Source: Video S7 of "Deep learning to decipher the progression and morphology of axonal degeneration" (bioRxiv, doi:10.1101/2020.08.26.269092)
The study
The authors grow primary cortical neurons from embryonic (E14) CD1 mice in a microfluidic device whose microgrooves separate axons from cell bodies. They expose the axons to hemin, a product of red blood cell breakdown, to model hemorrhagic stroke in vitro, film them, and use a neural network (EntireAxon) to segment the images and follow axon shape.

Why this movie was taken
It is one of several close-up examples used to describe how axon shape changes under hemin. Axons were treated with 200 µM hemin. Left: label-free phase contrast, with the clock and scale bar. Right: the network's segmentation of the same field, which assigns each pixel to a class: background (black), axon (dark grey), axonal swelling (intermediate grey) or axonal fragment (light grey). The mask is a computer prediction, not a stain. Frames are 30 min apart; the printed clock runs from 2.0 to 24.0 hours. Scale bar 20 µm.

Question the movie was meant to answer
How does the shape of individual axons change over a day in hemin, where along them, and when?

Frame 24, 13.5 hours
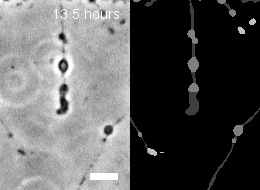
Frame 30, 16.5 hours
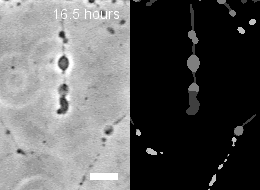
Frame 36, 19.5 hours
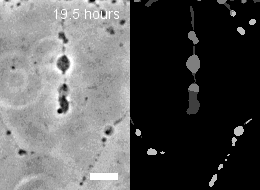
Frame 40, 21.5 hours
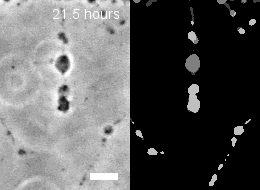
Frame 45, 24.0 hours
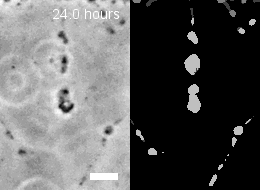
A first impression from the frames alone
The bulb clears with dark clumps at its two axial poles, then collapses to a residue lying along the old axon line. Seen: from 20.5 h the body pales but dark material remains at the cell-body pole and the opposite pole; at 24 h the round body is gone and a narrow residue lies on the axon axis. The lemon-shaped poles persist while the mask loses the threads. Inference: an axial cytoskeletal or membrane core may still cross the bulb and hold organelles while the surrounding cortex balloons away and bursts. This would mean the bulb is a side compartment around a remaining core, not a simple sac. Chance settling of debris, or flattening, could look alike.

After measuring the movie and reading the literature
Bursting axon bulb leaves residue on axon line
A swelling on an axon treated with a blood-breakdown product balloons mostly to one side and pales, then loses its round body within half an hour, leaving dark material along the axon's original line; two bulbs in two other movies lost their bodies in a roughly similar way, but most bulbs did not.

What cannot be tested here comes first: no dye marks rupture and no stain names the dark material. The untreated movie was not opened.

An axon in hemin carries a lemon-shaped swelling that leaves the terminal mass at about 12.5 h and settles some 10 µm nearer the cell body. The first reader saw it pale with dark material at both poles, then shrink to a narrow residue. The pixels agree, for this one bulb. From 16.5 to 22.5 h it grows from 125 to 203 px, mostly to the left. Left-flank contrast falls from 60 at 21.5 h to 18 at 23.5 h and below background at 24 h, while the axis stays at 76-112. In the last half hour its width halves, 14.2 to 7.6 px, and its axial length is kept. The residue lies 0.03 px from the early axon line, although the body reached 8.8 px to one side. Drift is at most 0.3 px; contrast dips at frames 43-44, so some of the paling is uncertain, but not the loss.

The clumps did not settle by chance: the upper one keeps its place from 20 to 24 h. A core crossing the intact bulb is not shown. At 23.5 h the gap between the clumps is darker than the left side but hardly darker than the right, and earlier nothing is resolved. Two anchored clumps joined by collapsed wall would look the same.

Two bulbs in two of five other movies lose their bodies similarly. In S3 a pale side lobe vanishes and the dark core and thread remain; in S4 a round bulb becomes a small residue. Their offsets from the thread, 0.5-1.5 and 0.9 px, are not improbable by chance (13-30% and 22%), the S4 residue is tilted 24 degrees, and neither has two polar clumps. Other bulbs pale and never collapse in the frames viewed; one leaves a ring. Of 28 sites lost by a detector, one was a clear collapse, and the detector was unreliable.

The simplest account is spheroid rupture or emptying, with anchored contents left on the axon. Rupture is established with dyes in other neurons, and swellings retain mitochondria and tubulin. The source prints the pale bulb with polar clumps in Figure 6B without discussing it, and does not show the collapse; Figures 4, 7 and 8 and the supplement text add nothing on it. What is left as new is the place of the residue, in one clear example: a modest addition to a known event.

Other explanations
1. Two clumps anchored at the poles with no core; the bridge at 24 h is wall or debris collapsed between them. For: no strand resolved before frame 43, right side nearly as dark as axis at frame 44, lower clump moves about 1.2 px toward the upper. Against: residue is on axis at once, bridge +60. About 0.45. It is a form of the best explanation that needs no core.
2. Flattening or thinning without rupture. For: gradual paling, weaker halo. Against: body lost in one step. About 0.2.
3. Chance settling of debris. Against: clumps are in place hours before and do not drift. For: in S3 and S4 the residue is no closer to the thread than 13-30% of the body would be. About 0.04 for the main bulb.
4. Focus, drift or display artefact. For: contrast dip at frames 43-44. Against: registration, unchanged neighbours, full-frame standard deviation unchanged at the S3 and S4 steps. About 0.03.
5. Bulb moved away: true of two S4 scan hits; in the main movie no new body appears. About 0.02.

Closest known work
Nearest opened: PMC7508847 (Yong 2020). Spheroids enlarge, rupture, admit dextran and release contents; actin accumulates in 47.5% and beta3-tubulin in 32.1%. Same: growth then loss of integrity. Differs: injured sympathetic axons, fluorescence; no residue position in the passages read. Left as new: where the unlabelled residue lies, with clumps at the two poles.
PMC8612704 (opened): swellings gather mitochondria, then burst, losing GFP and admitting dextran. Differs: no residue position.
PMC11581001 (opened): in vitro, 95% of spheroids disappear uniformly; calcium and cytoplasm reporters would miss unlabelled residue.
PMC5583981 (opened): spheroids hold mitochondria, tubulin and disorganised neurofilaments; no rupture.
PMC8534012 (opened): published form of the source.
PMC4540448 (abstract only): microtubules and organelles cluster centrally with neurofilaments displaced outward; a possible basis for a core.
Yong 2019 was seen only as a reference.

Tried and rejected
Core inside the intact bulb: not resolved before 23 h. Tether recoil at collapse: the bulb below moves about 2 px distally as the lower clump moves 1.2 px proximally; one frame, terminal mass changes shape too, not claimed. Residue position against the thread: strong in the main bulb, weak in S3 and S4. Census of 84 sites in S3 and S4 as a denominator: rejected, because it includes background texture and misses the S4 event. Abrupt-loss scan: mostly moving bulbs.

